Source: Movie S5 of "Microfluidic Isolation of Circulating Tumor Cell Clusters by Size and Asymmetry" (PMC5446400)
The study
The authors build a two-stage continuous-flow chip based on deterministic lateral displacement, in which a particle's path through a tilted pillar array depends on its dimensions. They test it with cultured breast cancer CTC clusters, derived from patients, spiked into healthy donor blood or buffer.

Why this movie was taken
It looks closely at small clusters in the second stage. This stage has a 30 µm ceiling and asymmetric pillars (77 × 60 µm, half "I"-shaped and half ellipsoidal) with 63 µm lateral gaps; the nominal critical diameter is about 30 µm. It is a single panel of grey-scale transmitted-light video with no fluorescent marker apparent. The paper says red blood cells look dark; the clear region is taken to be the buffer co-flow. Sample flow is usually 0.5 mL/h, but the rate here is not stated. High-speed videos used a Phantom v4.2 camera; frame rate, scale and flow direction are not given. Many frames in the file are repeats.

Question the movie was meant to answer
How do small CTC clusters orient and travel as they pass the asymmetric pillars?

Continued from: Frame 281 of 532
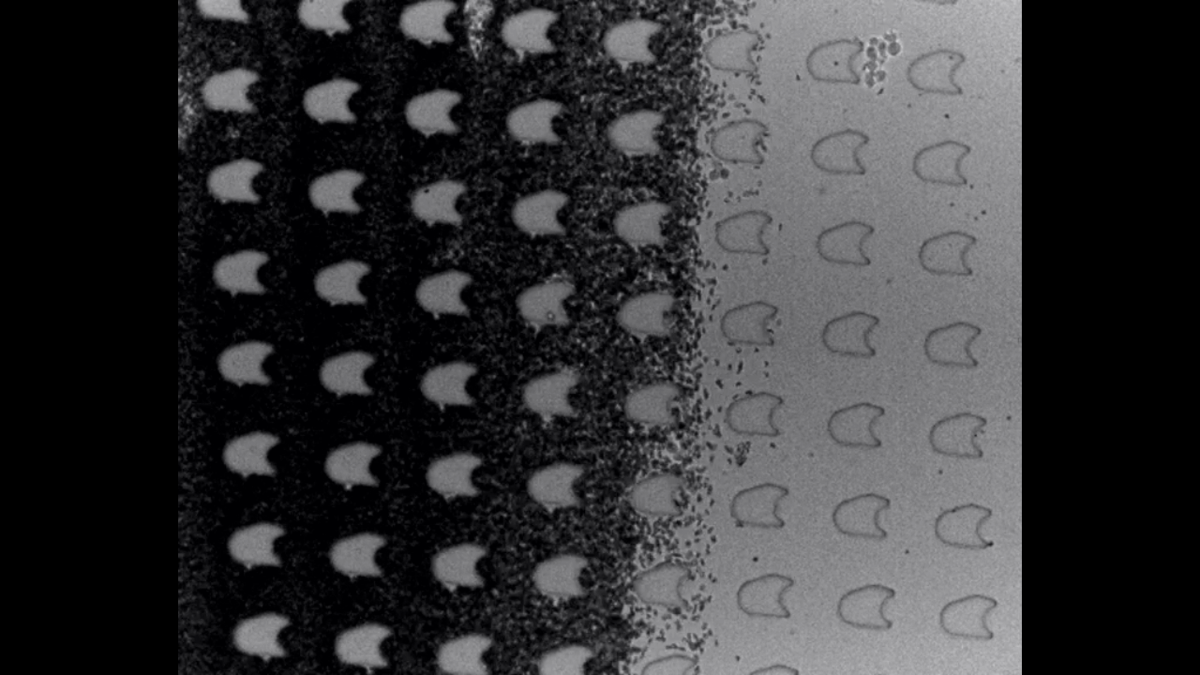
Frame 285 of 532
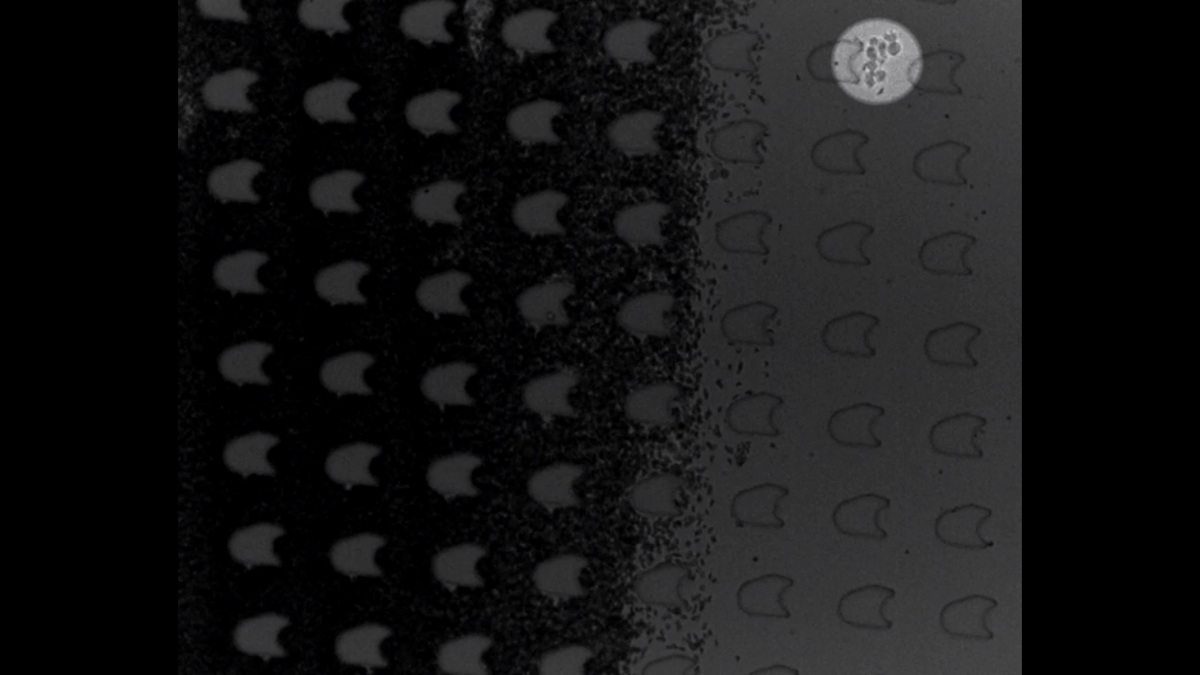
The system has not advanced: the second cluster, the red cells at the blood edge and the specks in the buffer keep the same positions, so this is another held instant. The standstill does not mean the larger cluster is caught at the notch, and the darkening is the authors' spotlight, not denser blood.

The spotlight shows that the authors follow this aggregate too, supporting its reading as a CTC cluster. Its nine or so rounded cells are more loosely packed than the first cluster's: a wider group, including the largest cell, lies upstream, and a narrower chain extends downstream, with clear gaps between some cells. Such an arrangement probably depends on few junctions, so it may bend or rearrange more easily under shear. This qualifies my expectation of more secure bumping, because a loose cluster's effective width could shrink below its outline. A small dark body at the downstream end may be a passing red cell or a fragment.

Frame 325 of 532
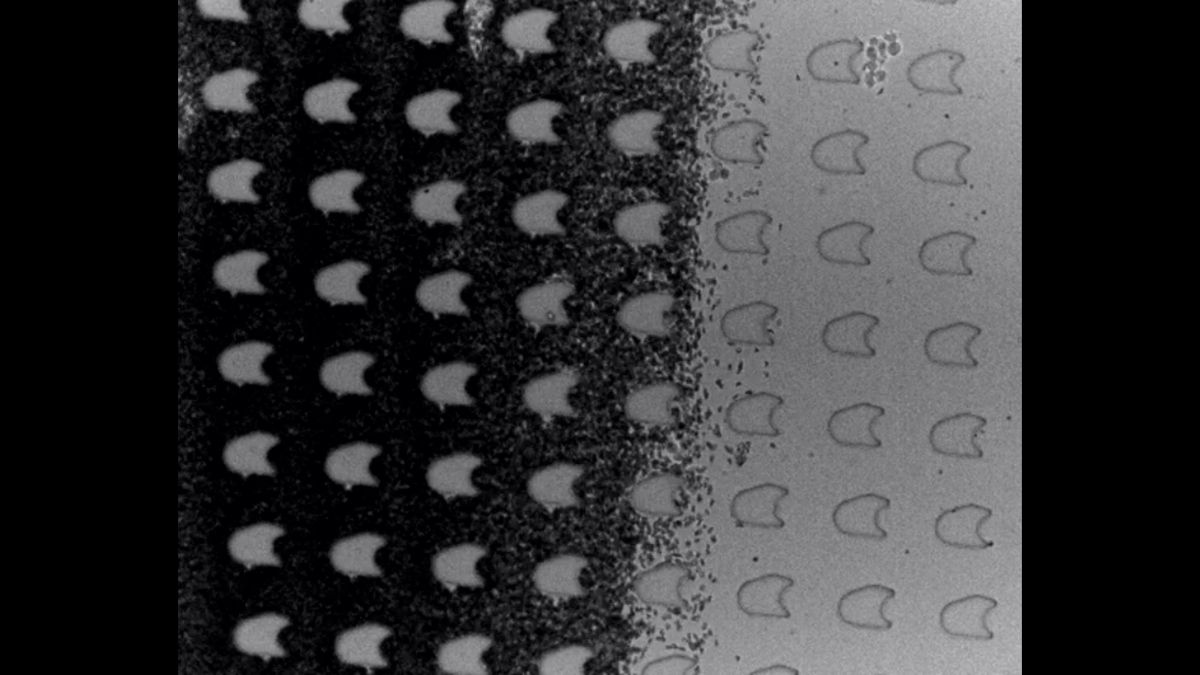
The system has not advanced: the second cluster, the red cells at the blood edge and the specks in the buffer hold their positions through frame 325, so this is still the same instant. It gives no transit time and does not test whether the cluster's loose junctions hold. The brightening is only the spotlight being removed.

With the neighbouring pillars visible again, the cluster fills roughly three-quarters of the 63 µm lateral gap, its downstream chain close to the notch and its largest cell upstream and farthest from that wall. If shear acts as it did on the first cluster, slowing cells near the pillar and carrying outer ones ahead, the large cell should swing forward past the chain. That would probably load the few junctions between the two groups, so bending or separation there is what to watch for. The pale patch in the blood is also held, so its identity remains open.

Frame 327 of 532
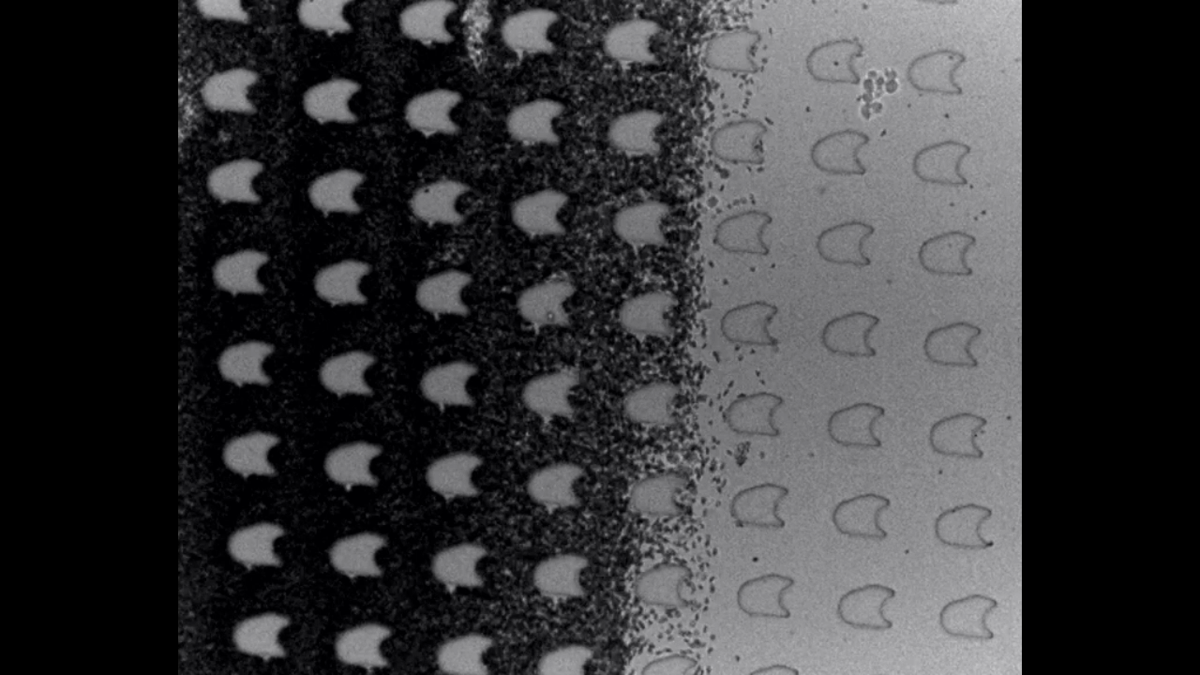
The second cluster is moving again, carried about 45 µm downstream past its notch with its nine or so cells still joined. Its thinner downstream chain now points in under the notch, a turn of perhaps 10–15° in the same sense as the first cluster's. Flow bending behind the pillar probably draws in the chain. The largest cell has not yet swung past the chain as I predicted, so the junctions between the two groups have faced only a small test. This is a single camera step, about as long as the cluster's last step before the hold, so the pillar is not slowing it here.

A small dark body now lies about 20 µm ahead of the cluster. It is probably the one noted at the chain's end, so it was not firmly attached, favouring a passing red cell, although a shed fragment remains possible. Another thin dark body, probably a red cell, still rides against the chain's pillar side. The pale patch in the blood also advances, though less far, so it is moving material rather than something stuck to the chip.

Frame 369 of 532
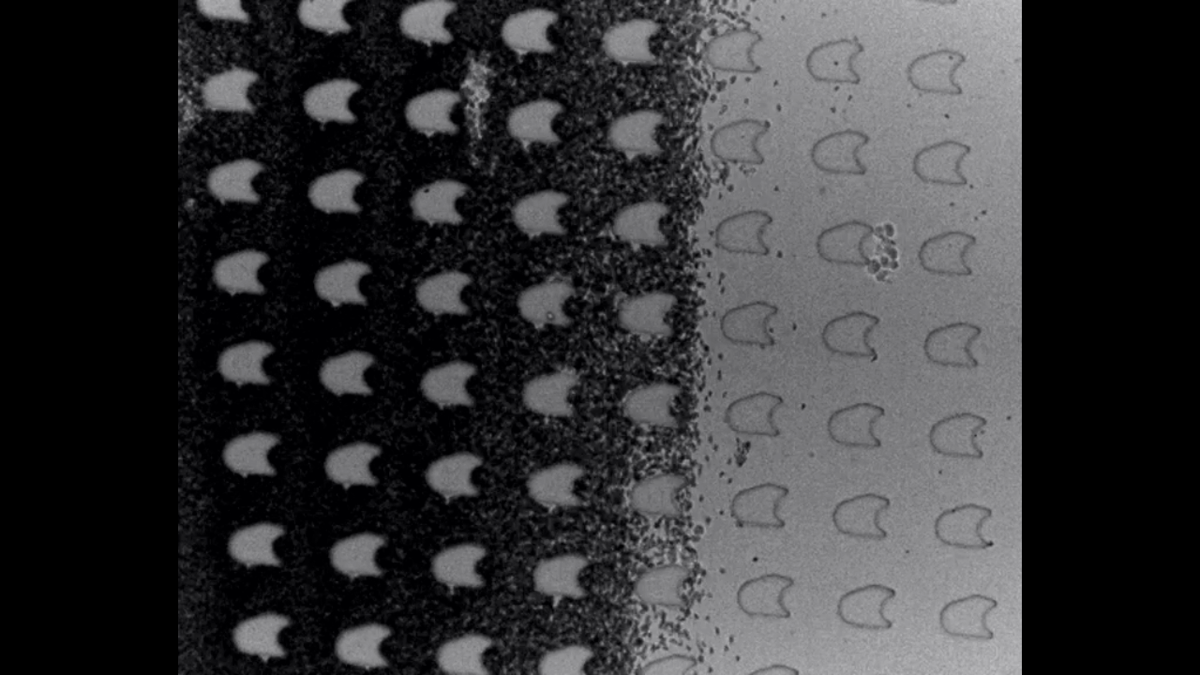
The second cluster tumbles like the first but more slowly, passing another notch and reaching a third with its nine or so cells still together. Its downstream end swings in toward the column, the cluster lies nearly across the flow at the next notch (frame 348), and by frame 369 it is mostly lengthwise again. It has made close to a half-turn in nearly two pillar spacings, so the group that trailed now leads. This fits the swing I predicted, and the loose junctions withstand it, though the cells visibly regroup. The cluster keeps to the notched side of its column, as bumping requires, despite its changing orientation.

The patch in the blood emerges as a granular streak over 100 µm long, on the notched side of its own column. It is probably an elongated aggregate, but a cell-poor pocket remains possible. It advances steadily, only about half as far as the cluster. Dense blood in the deeper lanes also moves more slowly than blood near the edge, but the streak lags even that, so drag on a large body in a shallow channel probably adds to its delay.

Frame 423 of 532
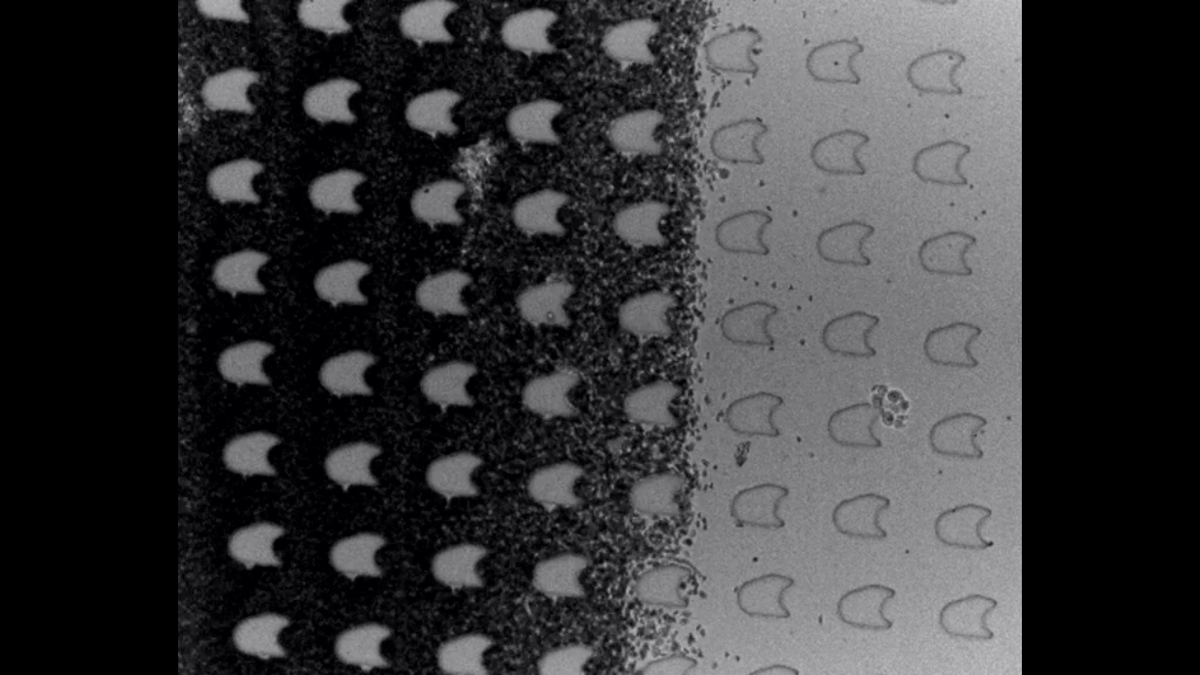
The second cluster is now bumped by the pillars much as the first was. It travels about 210 µm, past the fourth pillar to the fifth, and ends about 9 µm farther from the blood, matching the column's tilt. At the fourth pillar's upstream corner it slides roughly 15 µm outward, slowing to a little over half its speed, while turning across the flow (frames 380–392). It then speeds past the notch, swings lengthwise by frame 405, and drifts inward before turning obliquely toward the fifth. Wall contact or lubrication probably supplies the outward push.

Its nine or so cells stay joined but regroup from an open, elongated arrangement into a rounder mass, so its loose junctions probably act as hinges. This allays my concern that a loose cluster might slip from its lane.

The granular streak again moves about half as far, shortening and widening upstream of the next pillar. This probably reflects compression in slowing flow. It is therefore highly deformable: a loose aggregate or cell-poor pocket, rather than a rigid clump.

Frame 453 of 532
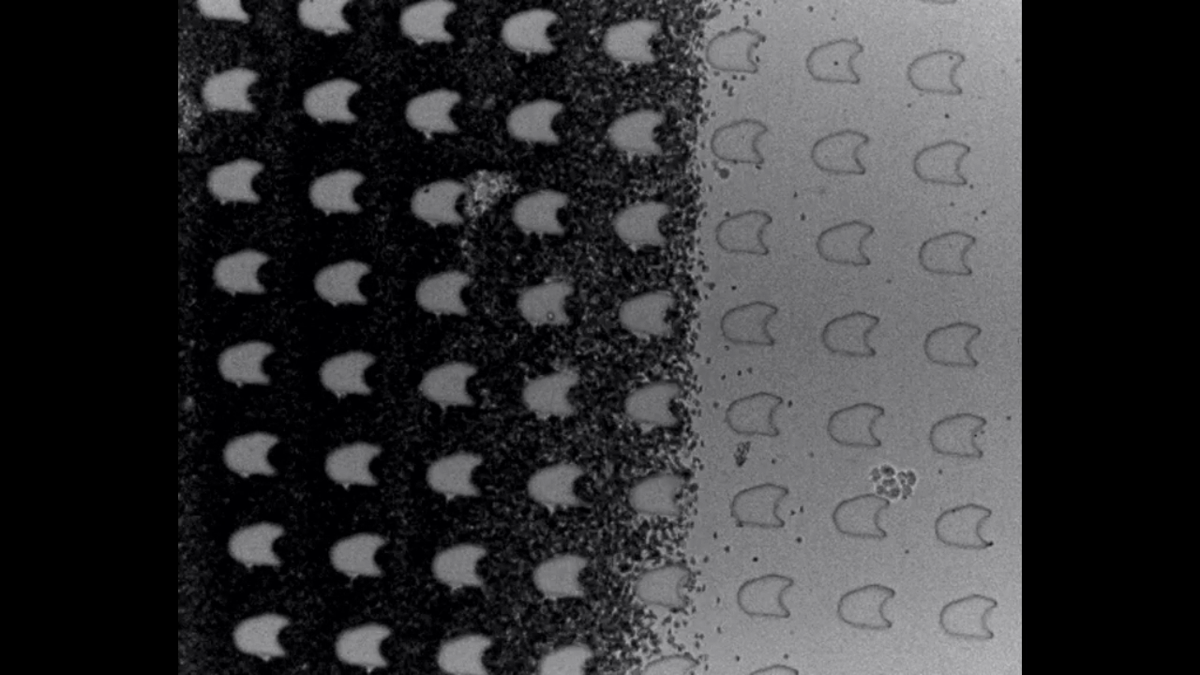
The second cluster repeats its tumble and bump cycle around the fifth pillar with all nine or so cells still joined, so the looseness of its junctions still has not cost it its lane. It arrives obliquely, hangs up at the notch (frames 423–438) while its long axis swings into line with the flow, then accelerates to roughly twice that speed and turns nearly across the flow by frame 453, still a compact mass. The turn keeps the same sense, with outer cells overtaking those slowed beside the pillar. It travels about 105 µm and shifts only a few micrometres outward, close to the column's tilt. Its inner cells now lie upstream of the sixth pillar's corner, set up for another bump.

The granular mass in the blood advances only about 40 µm, slides outward around its own pillar's upstream corner and spreads across the gap. Its honeycomb texture persists through this deformation, favouring a loose cell aggregate over a cell-poor pocket, though no marker identifies it. A faint thread still reaches downstream from it.

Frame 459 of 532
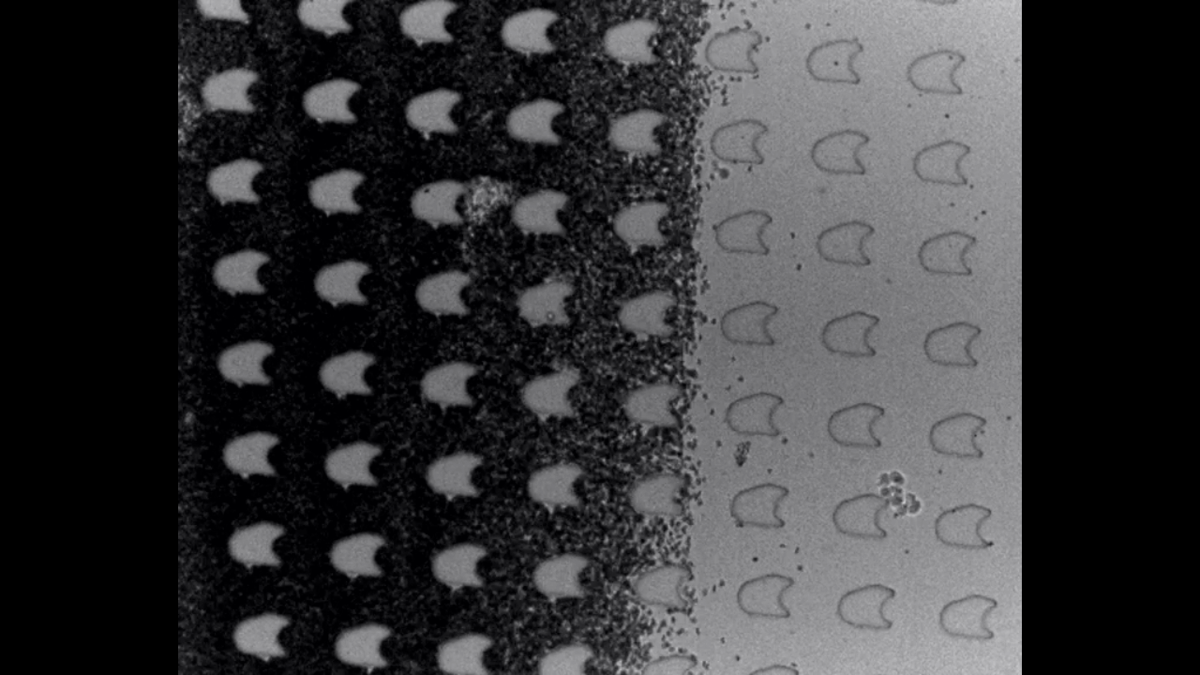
The sixth pillar is now turning and bumping the second cluster. Its inner cells reach the pillar's upstream corner and are held back there, while its outer cells swing ahead. The long axis turns from nearly across the flow to oblique, roughly 45°, in the same sense as before. The centre advances only about 15–20 µm, about two-thirds of its previous camera step, but shifts a further 5–10 µm outward, fitting a push from wall contact or lubrication.

The cells also regroup from a compact mass into two groups joined by a narrower waist, and the cluster lengthens to roughly 75 µm. Shear is probably concentrated on the few junctions at this waist, yet all nine or so cells remain together, supporting the idea that these junctions act as hinges.

The granular mass in the blood again moves about half as far, its upstream part catching up so that it becomes more compact beside its notch. This supports a deformable but cohesive aggregate.

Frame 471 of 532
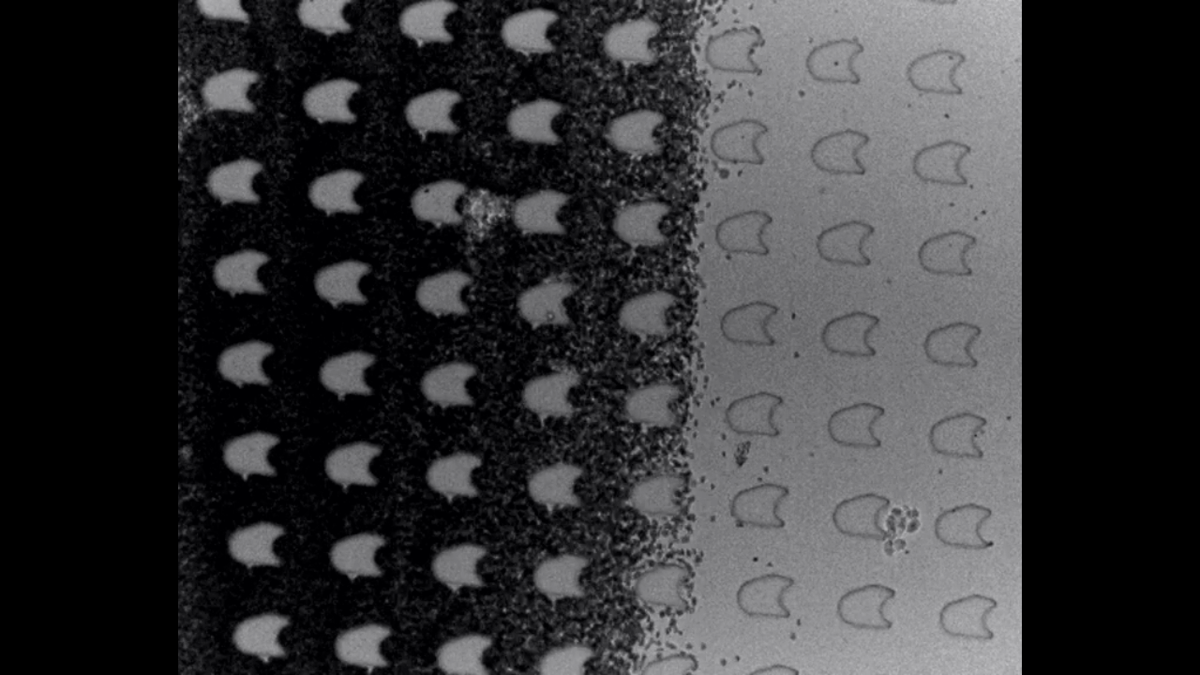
The sixth pillar carries the second cluster through the turn it began at the upstream corner, again in the same sense. The cluster's oblique axis lines up with the flow by frame 465, and by frame 471 the smaller downstream group points slightly in under the notch, roughly 55-60° of turn in total. The cluster advances about 45 µm with little further sideways shift, so the outward push is mostly over. Outer cells overtaking those slowed beside the wall still best explains the rotation.

The waist remains at frame 465, then the upstream group broadens as the cluster shortens slightly from about 75 to 70 µm. Two or three cells remain joined downstream, so the loaded junctions have bent without parting. In this lengthwise pose the cluster spans only about half to two-thirds of the gap.

The granular mass in the blood advances only about 15 µm, a third as far, and stretches slightly downstream while nearly filling its gap. Wall drag probably adds to the slower blood flow in delaying it.

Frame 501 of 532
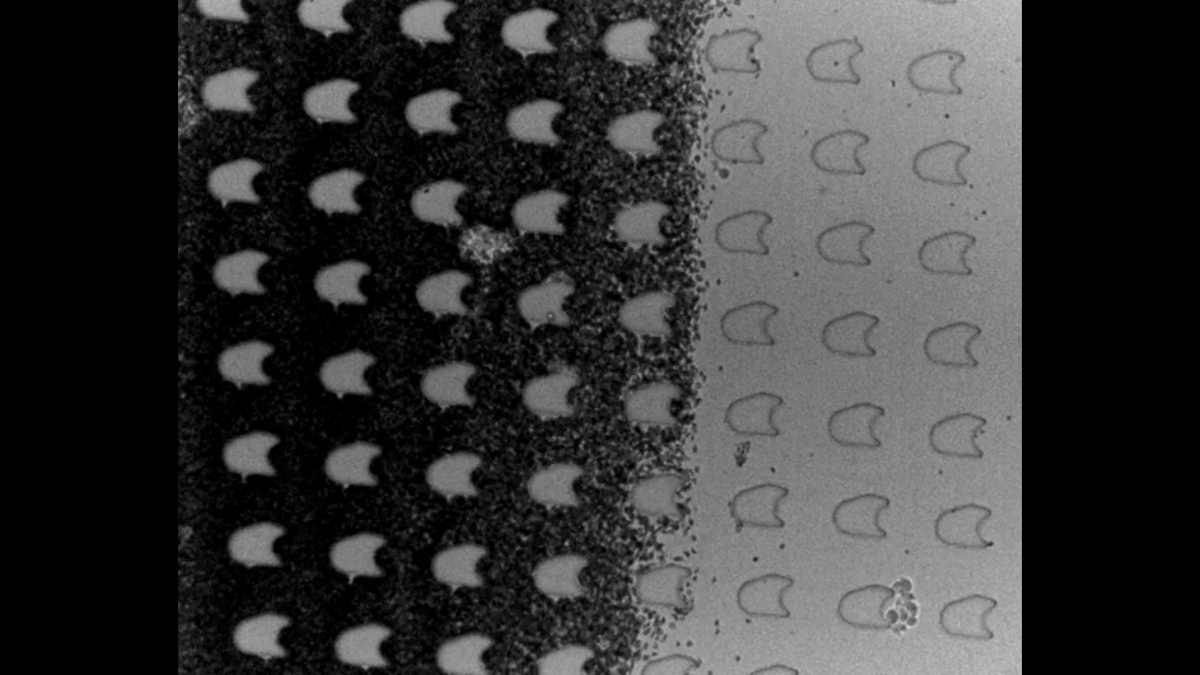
The seventh pillar now turns and bumps the second cluster, completing another half-turn in the same sense with all nine or so cells still joined. Leaving the sixth notch, its smaller downstream group swings inward until the cluster lies nearly across the flow in the gap (frames 476–486), then passes upstream, so the other group leads by frame 501. The centre first drifts about 10 µm toward the blood, probably following flow bending behind the pillar, then slides back 10–15 µm outward at the next upstream corner. There it slows to half its earlier speed or less while the granular mass keeps advancing steadily, so the delay is local, as expected from wall contact or lubrication.

The cells spread into an open arrangement while crossing the gap, and the cluster lengthens from about 75 to nearly 90 µm. It stays extended as it swings lengthwise beside the notch, its largest cell tucked into the hollow, again as if hinged by its junctions.

The granular mass clears its gap after about 50 µm, becoming wider across the flow. It may be relaxing or rotating, but its cells are unresolved.

